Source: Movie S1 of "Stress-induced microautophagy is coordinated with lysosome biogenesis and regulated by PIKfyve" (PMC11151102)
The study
The authors treat cultured human MCF10A breast epithelial cells with ionophores that stress lysosomes, and study how lysosomal membrane is turned over and whether the lipid kinase PIKfyve has a role.

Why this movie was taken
It illustrates the live imaging assay used to look for vesicles inside lysosomes. Cells express two tagged lysosomal membrane proteins, LAMP1-mCherry (red) and the cation channel GFP-TRPML1 (green); overlap looks yellow. They were treated with the sodium-proton ionophore Monensin, then with the PIKfyve inhibitor Apilimod at the end to enlarge lysosomes for viewing. Imaging is live structured illumination microscopy (SIM), one frame every 20 ms; the printed clock runs from 0.00 to 0.26 s. Left: wider view with a white box and a scale bar (10 µm according to the matching figure). Right: the boxed region enlarged, with the clock and no scale bar of its own.

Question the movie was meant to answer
Where are the two membrane proteins found on and within the enlarged lysosomes, and does anything change position over this short time?

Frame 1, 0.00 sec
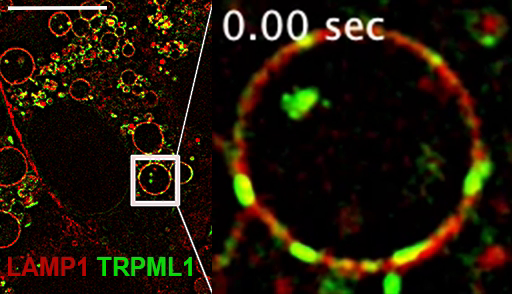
Lysosomes are degradative organelles whose limiting membrane carries heavily glycosylated LAMP1 and the cation channel TRPML1. PIKfyve makes PI(3,5)P2, the lipid that opens TRPML1 and supports membrane fission and retrieval from lysosomes. Monensin swaps luminal protons for sodium, raising pH and drawing in water. Apilimod then blocks PIKfyve; in other cells lysosomes then enlarge mainly by coalescing, because fusion outpaces fission (PMC8610251). The assay asks whether stressed lysosomes move pieces of their own membrane into the lumen.

Here this MCF10A cell holds several hugely swollen lysosomes among many small ones around the dark nucleus; the boxed one is 3.1 µm across, and its enlargement is turned by half a turn from the wide view. Its limiting membrane carries LAMP1 almost all the way round, whereas TRPML1 is concentrated in discrete patches, which could be membrane domains or small lysosomes pressed against the outside. Within the lumen sit a TRPML1-rich clump about half a micrometre wide with relatively little LAMP1, a fainter, wispy structure carrying both, and a dim LAMP1-rich body toward the large neighbouring lysosome. A LAMP1-rich bump also projects about 0.3 µm inward from the nucleus-facing wall. The free-lying bodies are probably intraluminal vesicles made from lysosomal membrane. GFP could stay fluorescent because monensin relieves acid quenching, or because TRPML1's N terminus faces the cytosol (PMC5676595), so an inward-budded vesicle would enclose an N-terminal tag. One optical section cannot exclude infoldings attached out of plane; free movement over the next frames would argue against that.

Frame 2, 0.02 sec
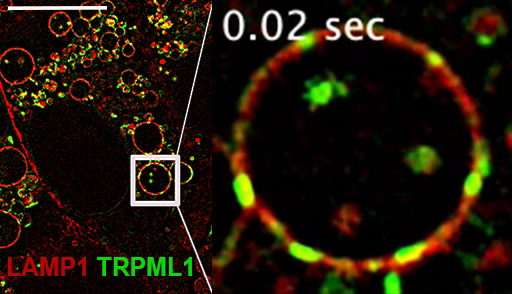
The TRPML1-rich body moves within the swollen lumen as a loose vesicle would: in 20 ms it shifts about a third of a micrometre, while the limiting membrane and its TRPML1 patches stay almost in place, so the lysosome itself has not moved. For an object about half a micrometre wide, that step is close to what Brownian motion in a watery fluid predicts, with no motor needed. This favours a detached intraluminal vesicle over a fixed infolding, although one step cannot rule out a long, flexible tether.

The wispy structure now appears as a compact, round body carrying both LAMP1 and TRPML1. It probably drifted into focus or slowed, since movement during SIM acquisition breaks up an object's outline; the clump's spiky edge may have the same cause. The LAMP1-rich body is clearer too, but has hardly moved. Intraluminal bodies therefore differ in their LAMP1-to-TRPML1 ratio, perhaps reflecting the membrane patches they came from.

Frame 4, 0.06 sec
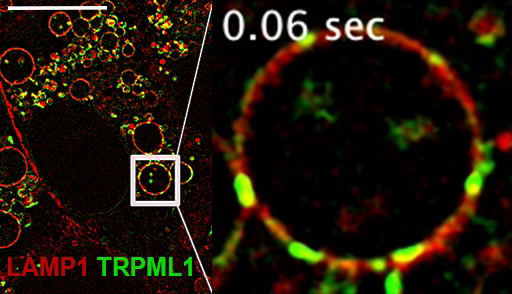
The intraluminal bodies keep moving while the limiting membrane stays put. The mixed LAMP1-TRPML1 body travels about 0.4 µm in 40 ms, whereas the TRPML1-rich clump holds nearly still for 20 ms, then shifts roughly 0.2 µm in another direction. The LAMP1-rich body makes little net progress. Such uncoordinated steps fit separate vesicles diffusing in dilute lumen better than rotation of the whole lysosome or a shared current, though out-of-plane tethers remain possible.

All three bodies look frayed and dim by the end. They have probably moved during SIM acquisition or left focus rather than burst: TRPML1 and LAMP1 on the limiting membrane stay bright, so bleaching or a general loss of fluorescence is unlikely.

TRPML1 patches keep their positions, but membrane domains and docked vesicles would both diffuse too slowly to tell apart here. The wide view appears frozen, so it says nothing about movement in other lysosomes.

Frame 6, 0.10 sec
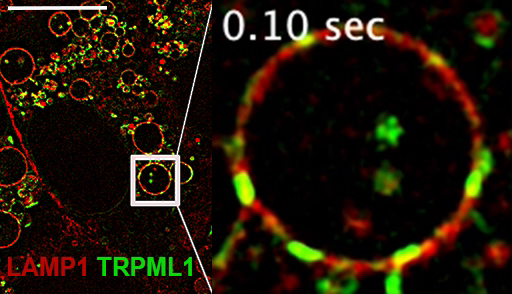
The intraluminal bodies remain mobile and intact: the TRPML1-rich clump regains much of its brightness within 20 ms, and the mixed LAMP1-TRPML1 body becomes compact again by the end, supporting motion or focus, not bursting or bleaching, as the cause of their earlier fraying.

Matched by composition, the TRPML1-rich clump first shifts only about 0.2 µm, then jumps roughly 1 µm across the lumen in 20 ms, while the mixed body moves about 0.3 and then 0.4 µm, a net 0.7 µm toward the side facing the large neighbouring lysosome. A 1 µm jump is about three times the typical Brownian step for a half-micrometre vesicle. Either the vesicle is smaller than its motion-blurred image, or the clump left focus and a similar vesicle entered. If it is the same vesicle, a short tether is unlikely.

The LAMP1-rich body barely moves, about 0.1 µm per frame. Its centre lies roughly 0.6 µm from the wall in this section, too far for drag from that wall to slow it much, so a tether, or contact with limiting membrane above or below the section, is a better guess. The limiting membrane and its large TRPML1 patches hold their positions, so the lysosome is not rotating appreciably. The still wide view matches this moment, with the same three bodies.

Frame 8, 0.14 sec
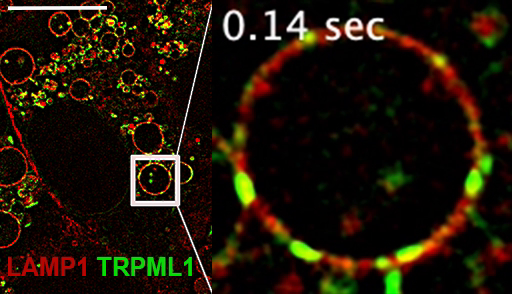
The TRPML1-rich vesicle has probably diffused out of the optical section: it dims to a small remnant within 20 ms and is gone by the end. The lysosome's lumen is much deeper than the focal slice, and a few tenths of a micrometre of vertical Brownian movement would suffice. Bursting or fusion with an out-of-plane wall remains possible, but steady TRPML1 patches on the limiting membrane argue against bleaching.

The mixed body stays visible but moves only about 0.1-0.2 µm per frame, and the LAMP1-rich body again barely shifts. The mixed body's TRPML1 becomes more prominent, then fades, too fast for protein sorting; rotation, focus or movement during acquisition could do this. Composition is therefore a weaker identity tag than I assumed, and the earlier 1 µm jump may be a mix-up between vesicles.

Outside the lysosome, a TRPML1 spot separates more clearly from one wall patch, so at least some of this signal probably belongs to a neighbouring small organelle.

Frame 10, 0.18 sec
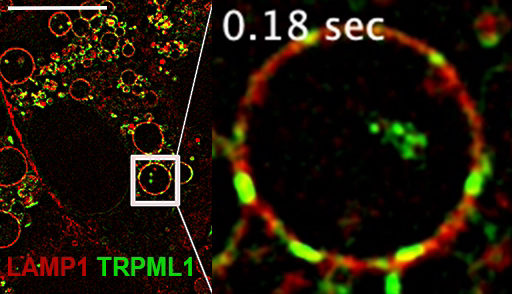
A TRPML1-rich intraluminal body comes back into the optical section, first as a faint, ragged cluster and 20 ms later as a bright group of spots about 0.8 µm long, with almost no LAMP1. Bursting or fusion does not explain this. The vanished vesicle probably drifted back into focus, although another could have replaced it. The mixed body disappears from its old position as the cluster appears about 0.9 µm away, so it either left focus or made that jump; identity cannot be settled. The cluster then shifts roughly 0.5 µm, again consistent with free diffusion.

Its separate spots could be several small vesicles clumped together, or one vesicle broken up by movement during SIM acquisition. The LAMP1-rich body stays nearly in place but fades.

Two other LAMP1-rich structures hug the inner face of the limiting membrane and behave differently. The bump on the nucleus-facing wall has kept its place since the first frame, as an infolding or a stuck vesicle would. On the wall away from the nucleus, a second one visible since about 0.04 s has slid some 0.3 µm along the membrane without leaving it, so it may be a vesicle resting against the wall or a fold moving with it. Neither is seen pinching off. The large wall TRPML1 patches remain fixed.

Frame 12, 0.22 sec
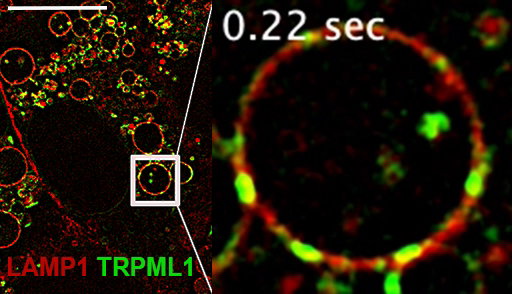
The lumen holds at least two separate mobile bodies, probably intraluminal vesicles. The TRPML1-rich cluster gathers into one compact body about half a micrometre wide, moving roughly 0.3 µm and then 0.5 µm in a new direction toward the nucleus-facing wall; a small LAMP1-containing spot now lies within it. A faint, mixed LAMP1-TRPML1 body appears about 0.8 µm from it. That mixed body is probably the one lost earlier, back in focus, which weakens the idea that it jumped to become the cluster; a different vesicle remains possible.

The cluster's collapse within 20 ms is too fast to read as membrane remodelling. Its scattered spots were probably motion blur or vesicles briefly overlapping, so the 0.8 µm length was not a reliable size.

The LAMP1-rich body again stays on the side facing the neighbouring lysosome, so its confinement persists. The sliding LAMP1 structure dims and steps back a little along the wall, while the bump on the nucleus-facing wall stays attached, with no pinching off visible. The large TRPML1 wall patches remain fixed.

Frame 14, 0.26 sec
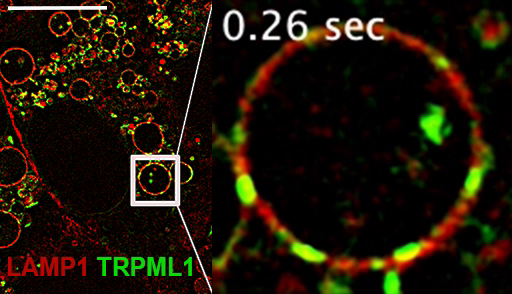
The TRPML1-rich intraluminal body jiggles in place, while the mixed LAMP1-TRPML1 body keeps wandering. The first shifts only 0.1-0.2 µm and steps back, ending near its starting point about half a micrometre from the wall; a loose tether could slow it, but two short steps also fit chance. The mixed body, still faint and ragged, moves about 0.3 and then nearly 0.5 µm, so the two remain uncoordinated. The LAMP1-containing spot on the TRPML1-rich body sharpens and then weakens, while the body's overall LAMP1-to-TRPML1 ratio barely changes, so rotation or focus explains it better than protein exchange.

The LAMP1 bump on the nucleus-facing wall is still clear at 0.24 s and drops to about half its signal in the last frame without leaving its place or releasing a visible vesicle. It had already thinned and recovered around 0.06 s, so one dim frame does not show that it retracted or pinched off. It remains the best candidate for an attached infolding.

Over 0.26 s, the large TRPML1 wall patches hold still while the TRPML1-rich and mixed bodies move, supporting detached vesicles in fluid lumen. The LAMP1-rich body stays within about 0.15 µm throughout and is probably held. No body was seen forming, so the movie cannot establish how they arose or what PIKfyve contributed.

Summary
Lysosomes normally balance incoming membrane with fission and retrieval, which PIKfyve's lipid PI(3,5)P2 supports. Here, monensin probably drew water into the lumen and PIKfyve inhibition added enlargement, probably by letting fusion outpace fission, giving a lysosome 3.1 µm across. From 0.00 to 0.26 s its limiting membrane stayed in place, with LAMP1 almost all round and TRPML1 concentrated in fixed patches. Inside, a TRPML1-rich body, a mixed body and a fainter LAMP1-rich body differed in composition and movement. The TRPML1-rich body moved within 20 ms, frayed by 0.06 s, became bright again by 0.10 s and was gone by 0.14 s. A similar body returned by 0.18 s, compacted by 0.22 s and lingered near the nucleus-facing wall to 0.26 s. The mixed body wandered, at times out of view, while the LAMP1-rich body stayed within about 0.15 µm. Brownian motion of detached vesicles in fluid lumen, with passage through focus, best explains the two mobile bodies. A LAMP1-rich bump stayed on the nucleus-facing wall, and another LAMP1-rich structure slid about 0.3 µm along the opposite wall between 0.04 and 0.18 s. No vesicle was seen forming.

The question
The movie answers the question partly. It shows clearly that LAMP1 nearly outlines the limiting membrane, TRPML1 is patchy there, and both proteins also occur on bodies within the lumen (0.00, 0.06 s). Position does change: the TRPML1-rich and mixed bodies move independently, mostly by 0.1-0.5 µm per frame, while the large wall patches stay fixed (compare 0.00, 0.06, 0.18 and 0.26 s). Individual identity is lost around 0.14-0.18 s, so continuous tracks and the apparent 1 µm jump are uncertain. One optical section cannot fully exclude long tethers. One lysosome, with no untreated comparison and a wide view that is a still of 0.10 s, cannot show the vesicles' origin or PIKfyve's role. The study's companion movie of GFP-LC3 also shows bodies jumping between frames inside steady lysosomal rims, so such motion is not peculiar to this lysosome.

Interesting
First, intraluminal bodies differ in LAMP1-to-TRPML1 ratio, and the brightest has relatively little LAMP1. Selective uptake of TRPML1-rich membrane could explain this, as could LAMP1 degradation or engulfed small organelles. The difference is fairly sure; sorting is a guess. A commentary by researchers behind the study reports that vesicles induced this way carry LAMP1 and TRPML1 equally often although individual ones differ, and argues against selection during vesicle formation (PMC11864672). Swapping fluorophores and following formation over minutes would test it.

Second, GFP stays bright inside the lumen. Monensin's effect on pH could explain this, but TRPML1's N terminus faces the cytosol (PMC5676595), so an inward-budded vesicle would enclose an N-terminal GFP and could protect it; GFP also resists lysosomal proteases (PMC11864672). Confidence is moderate. Washing out monensin, with a pH sensor and a membrane-permeabilising control, could separate the explanations.

Third, the LAMP1-rich body stays on the side facing the large neighbouring lysosome while others roam. Its steps, about 0.06 µm, imply diffusion some 25 times slower than expected for a free vesicle of its size. Drag from the visible wall, 0.6 µm away, would account for less than a twofold slowing. A tether, an infolding or out-of-focus limiting membrane fits better; that it is held is fairly sure, by what is not. Fast volumetric imaging and correlative electron tomography could reveal a connection, and would also show whether the wall bump is an attached bud and whether wall TRPML1 patches are domains or docked organelles.

